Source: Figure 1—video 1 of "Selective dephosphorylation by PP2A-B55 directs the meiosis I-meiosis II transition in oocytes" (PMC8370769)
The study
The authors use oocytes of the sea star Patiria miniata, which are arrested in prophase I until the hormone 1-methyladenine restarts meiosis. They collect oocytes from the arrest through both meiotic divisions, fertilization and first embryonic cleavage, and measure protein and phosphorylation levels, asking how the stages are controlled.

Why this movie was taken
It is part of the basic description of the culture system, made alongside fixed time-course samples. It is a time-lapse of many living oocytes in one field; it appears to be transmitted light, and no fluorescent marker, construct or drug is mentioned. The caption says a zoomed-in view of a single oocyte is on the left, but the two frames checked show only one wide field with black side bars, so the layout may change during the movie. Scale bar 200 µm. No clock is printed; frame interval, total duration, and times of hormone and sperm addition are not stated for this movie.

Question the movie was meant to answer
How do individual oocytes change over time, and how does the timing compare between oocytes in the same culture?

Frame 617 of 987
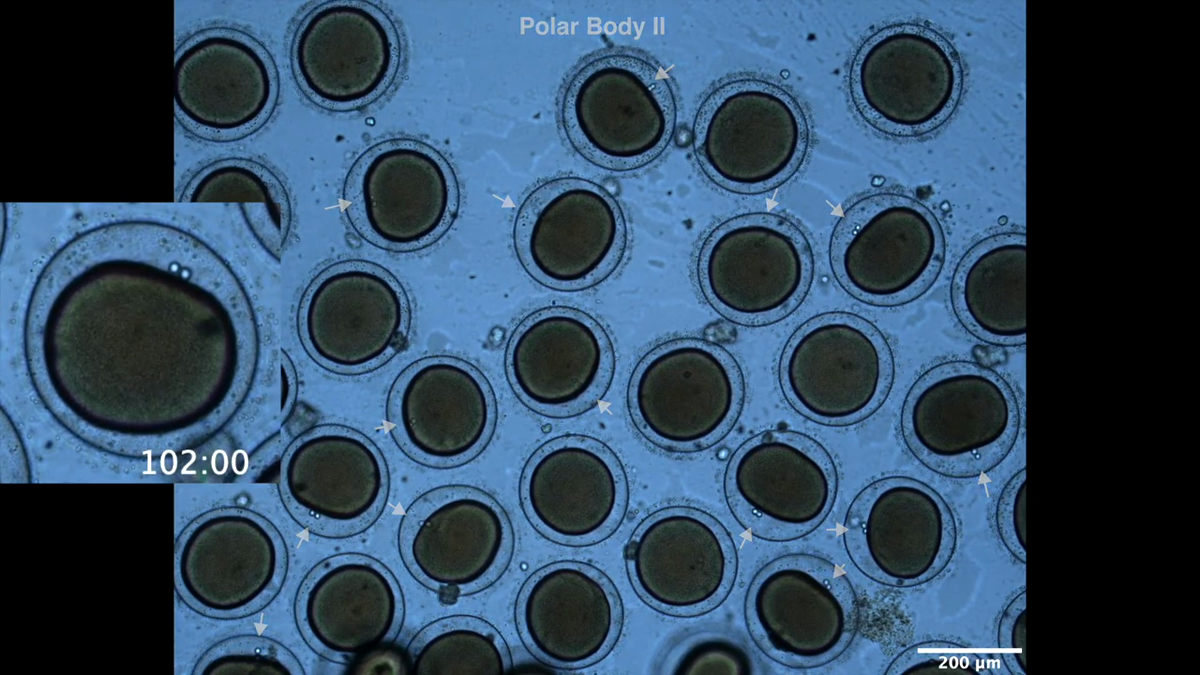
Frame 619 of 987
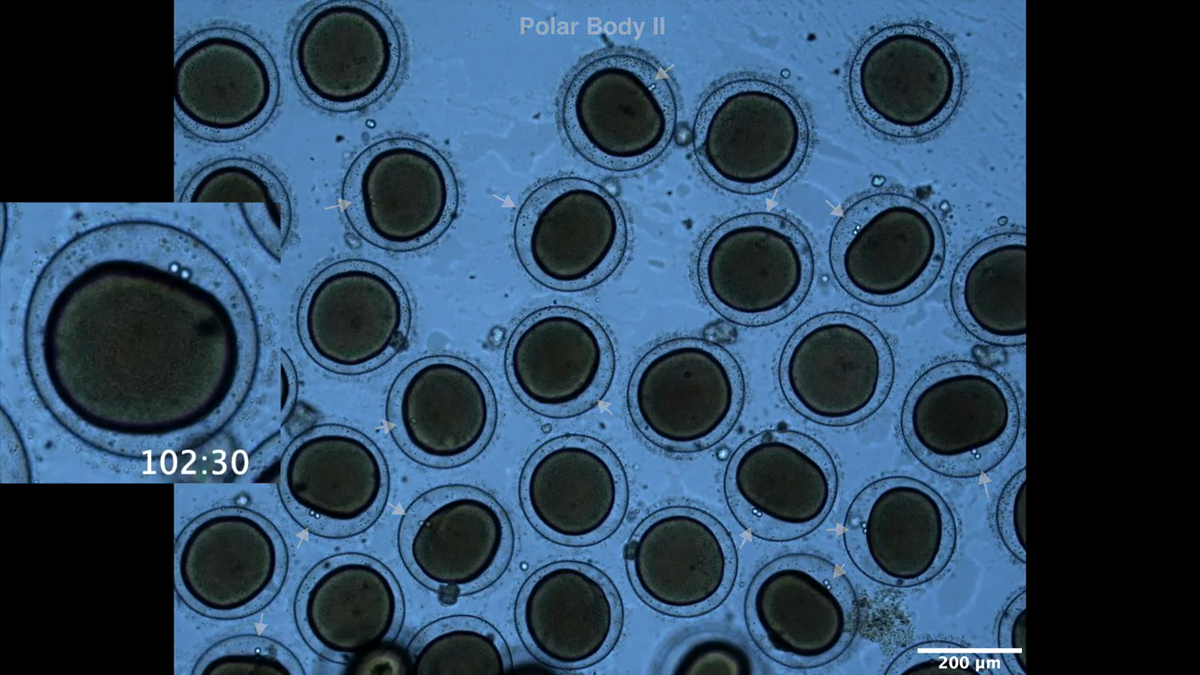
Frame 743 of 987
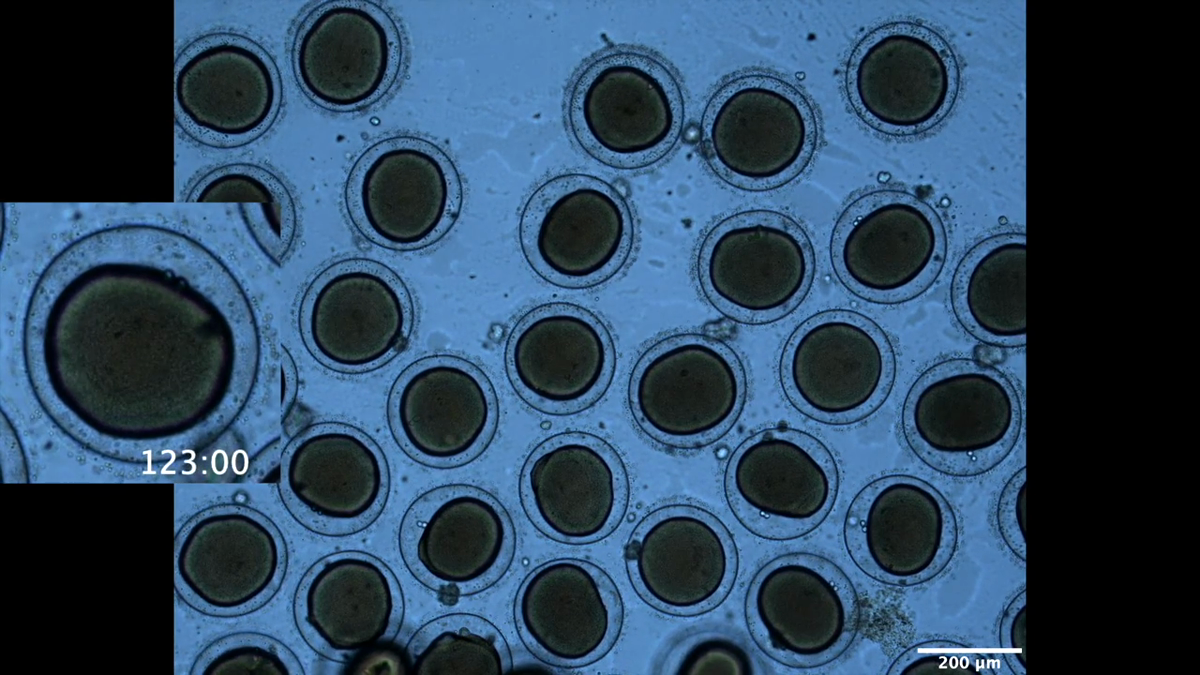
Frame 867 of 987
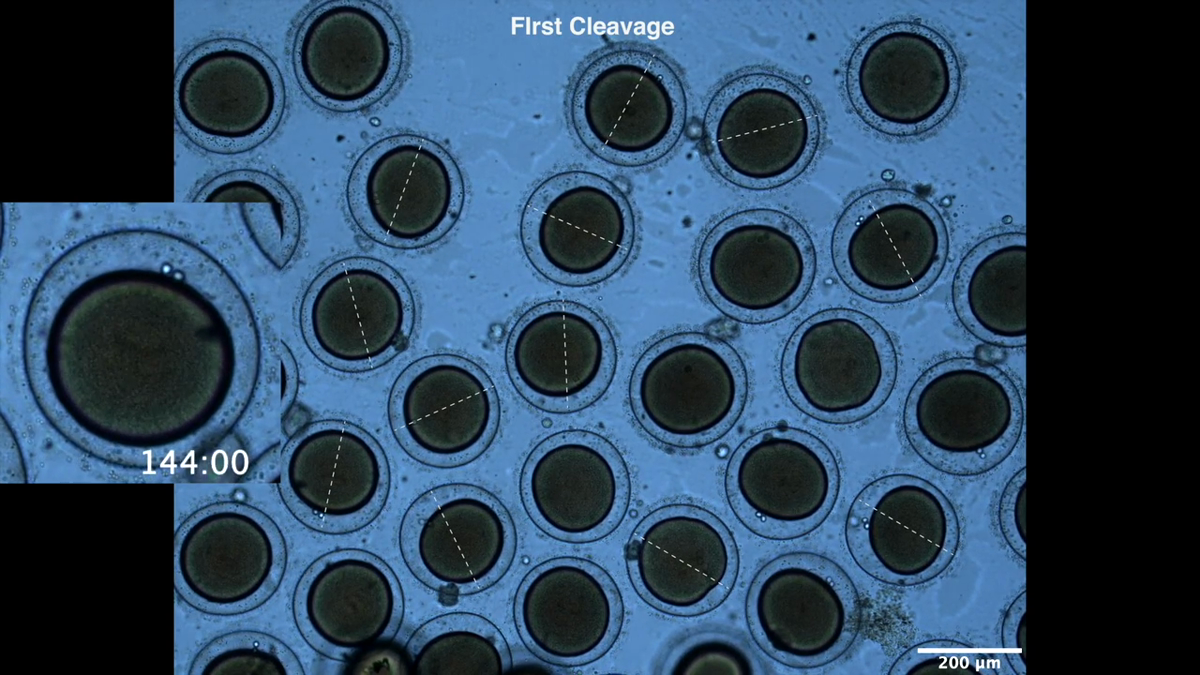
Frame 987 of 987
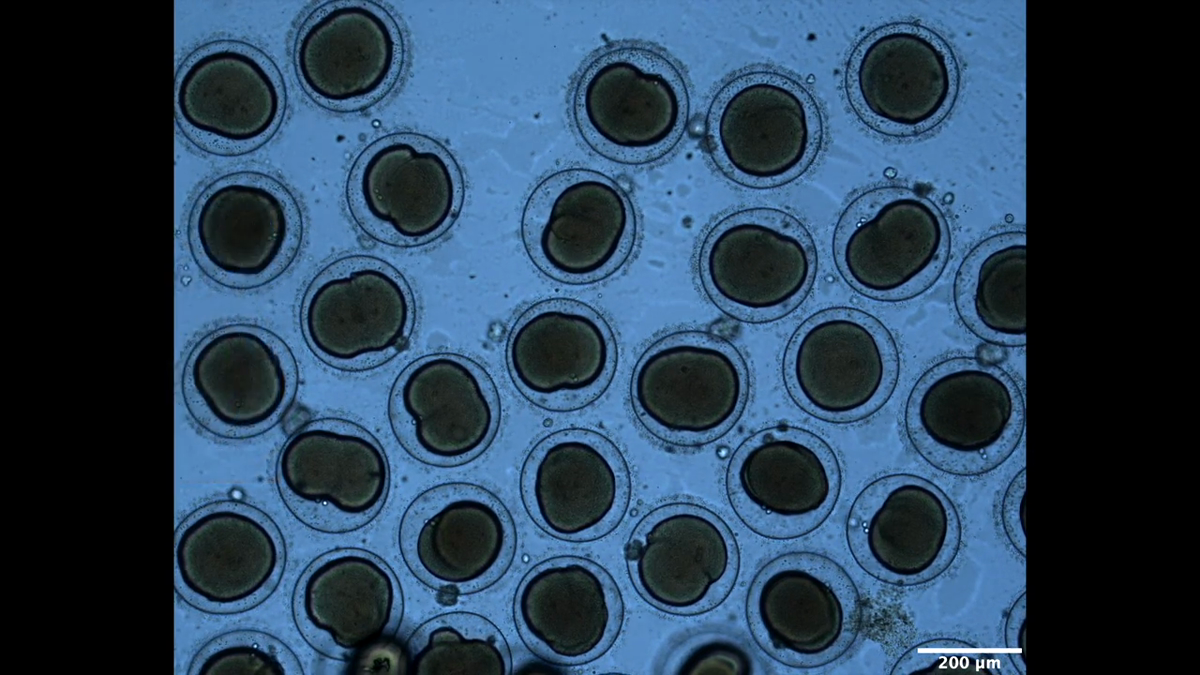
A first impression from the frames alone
A transient interphase lobe forms on the same flank that later becomes the pale lobe of first cleavage. Seen: a pale crescent grows beside the polar bodies around 107:30–117:00, shrinks, and is nearly gone by about 131:00. At 149:30 a similar crescent reappears on the same flank, now along the authors' cleavage plane. The notes say the dents do not progress to cleavage, but they do not compare their position with the later furrow. Inference: this could be a pseudocleavage, with cortical actomyosin or the sperm aster already marking the future division axis about 40 minutes ahead. The lobe could instead mark a persistently weak cortical patch. A tilted cell whose lower part slips into view both times would look similar, and this is one clear case only.

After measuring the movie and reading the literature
Early egg bulge mostly follows the polar bodies
One sea star zygote does bulge on the same flank twice, about 45 minutes apart, but in 11 of 12 zygotes with polar bodies at the visible edge the early flattening simply points within 30 degrees of the polar bodies, and in 4 of 12 zygotes with a marked division plane it points 60 to 80 degrees away from that plane, so it is not a reliable early mark of where the egg divides.

A sea star egg releases two polar bodies at its animal pole and then rests about 50 minutes before first cleavage. The first reader saw one zygote bulge on one flank during that rest and again on the same flank at cleavage, and suggested that the first bulge marks the division plane.

The observation holds in this one zygote. The crescent appears at about frames 601-631, peaks near 661-691, is gone by 769 and returns at 881-891. It spans about 155-245 degrees early and 150-275 degrees at cleavage, with the polar bodies at its margin; a groove detector finds nothing between. An exposure step at frame 619 does not explain it.

The early change is shared: 22 of 23 zygotes deform, and median aspect ratio runs 1.04, 1.21, 1.09, then 1.24 at cleavage.

As a mark of the division plane it is unreliable. In 11 of 12 zygotes with polar bodies at the rim, the flattening points within 30 degrees of them, and furrows also pass near them (median 25 degrees, n=9), as expected from the known first cleavage axis of this species. Early and late axes agree within 30 degrees in 10 of 12 of these cells but in 4 of 10 without rim polar bodies (group difference p=0.024). In 4 of 12 zygotes with a drawn furrow the early axis is 62-80 degrees off. The method itself recovers drawn furrows within 11 degrees in 12 of 12.

Several measurements go the other way. The early axis is nearer the furrow than the polar bodies are in 6 of 9 rim cells (p=0.65). Profiles aligned on the polar bodies match better within than between cells (p=0.005), though a pre-cleavage control does equally well (p=0.006), so this points to lasting residual shape rather than the early peak. Rim cells show weak same-side persistence (p=0.036, uncorrected); all 23 cells together do not (p=0.28). Cells without rim polar bodies deform half as much, and the four strongest differ by only 5-41 degrees, so chance agreement there is not firmly shown.

The likely account, inferred, is an axis-aligned contraction at meiotic exit, related to known starfish surface contraction waves, followed by cleavage along the same axis, with tilt giving the lobe its crescent look. Cause is untested: there is no 3D, cytoskeletal marker or perturbation, one movie, and polar bodies were placed by eye. The source paper uses the movie for synchrony only; opened figures measure no zygote shape.

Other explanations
1) Early mark of the division plane (pseudocleavage). For: 1 clear lobed cell; early axis within 30 deg of the furrow in 8 of 12 drawn cells, 8 of 9 with rim polar bodies. Against: 0 of 3 drawn cells without rim polar bodies, plus F (76 deg, well deformed at 0.062). D, J and Y were weakly deformed (0.027-0.033). Not excluded as a weak bias; about 8%. 2) Persistent cell-specific asymmetry (cortical patch, off-centre aster, lasting residual shape). For: within-cell profile match beyond the polar-body alignment (p=0.005), same-side match in rim cells (p=0.036, uncorrected; leave-one-out r 0.20-0.33; p 0.013-0.074 when polar-body angles are jittered by 10 deg). Against: no same-side match over all 23 cells (r=0.05, p=0.28); cell Q reversed (r=-0.88); the whole-profile match is equally present in the pre-cleavage control, so it is not specific to the early peak. About 17%, and it can coexist with the best explanation. 3) Tilt alone: probably gives the crescent look, but polar bodies and envelope stay in place and outlines change across the culture. About 4%. 4) Exposure, splice or compression artefact: under 1%.

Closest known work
Nearest: PMC5636809 (opened, passages): surface contraction waves in starfish oocytes flatten the cortex along the animal-vegetal axis at polar body formation, through Rho/myosin. Same: axis-aligned cell-cycle shape change. Different: oocyte meiosis, not the later fertilized interval, and no comparison with first cleavage. PMC6264906 (opened, passages): the wave is symmetric about the same axis and the animal pole region remains deformed. PMC9380389 (opened, passages): first cleavage in Patiria miniata aligns with the animal-vegetal axis (27 embryos, p<0.001); no early lobe. PMC9206115 (opened, passages): Rho/RGA-3/4 waves at polar body emission and cytokinesis. PMC3832532 (abstract only): animal pole tension in meiosis. Left as new: only the measurement of the post-meiotic deformation and its comparison with polar bodies and first cleavage in one culture. Searches 15, 16, 21-23, 27, 28, 33 found no report of it; the search covers titles and abstracts of open papers only.

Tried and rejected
First segmentation merged envelopes with cells; discarded. A check had a sign error in reported axis angles, so its furrow and polar-body offsets are void; a check replaces it. Positive control after the correction: cleavage elongation is perpendicular to the authors' furrows within 11 deg in 12 of 12 marked cells. Left out: edge cells A and V (black bar, debris); late cell Q from axis tests. Polar-body angles were read by eye and not blind; jitter of 10 deg moves the same-side p between 0.013 and 0.074. The claim that nearly all of the same-cell agreement vanishes once polar bodies are considered was too strong and is withdrawn: see the within-cell p=0.005 and the 6 of 9 comparison. Whole-profile agreement is not specific to the early peak (drift control r=0.32; aligned control 0.55). Several tests were run without correction.

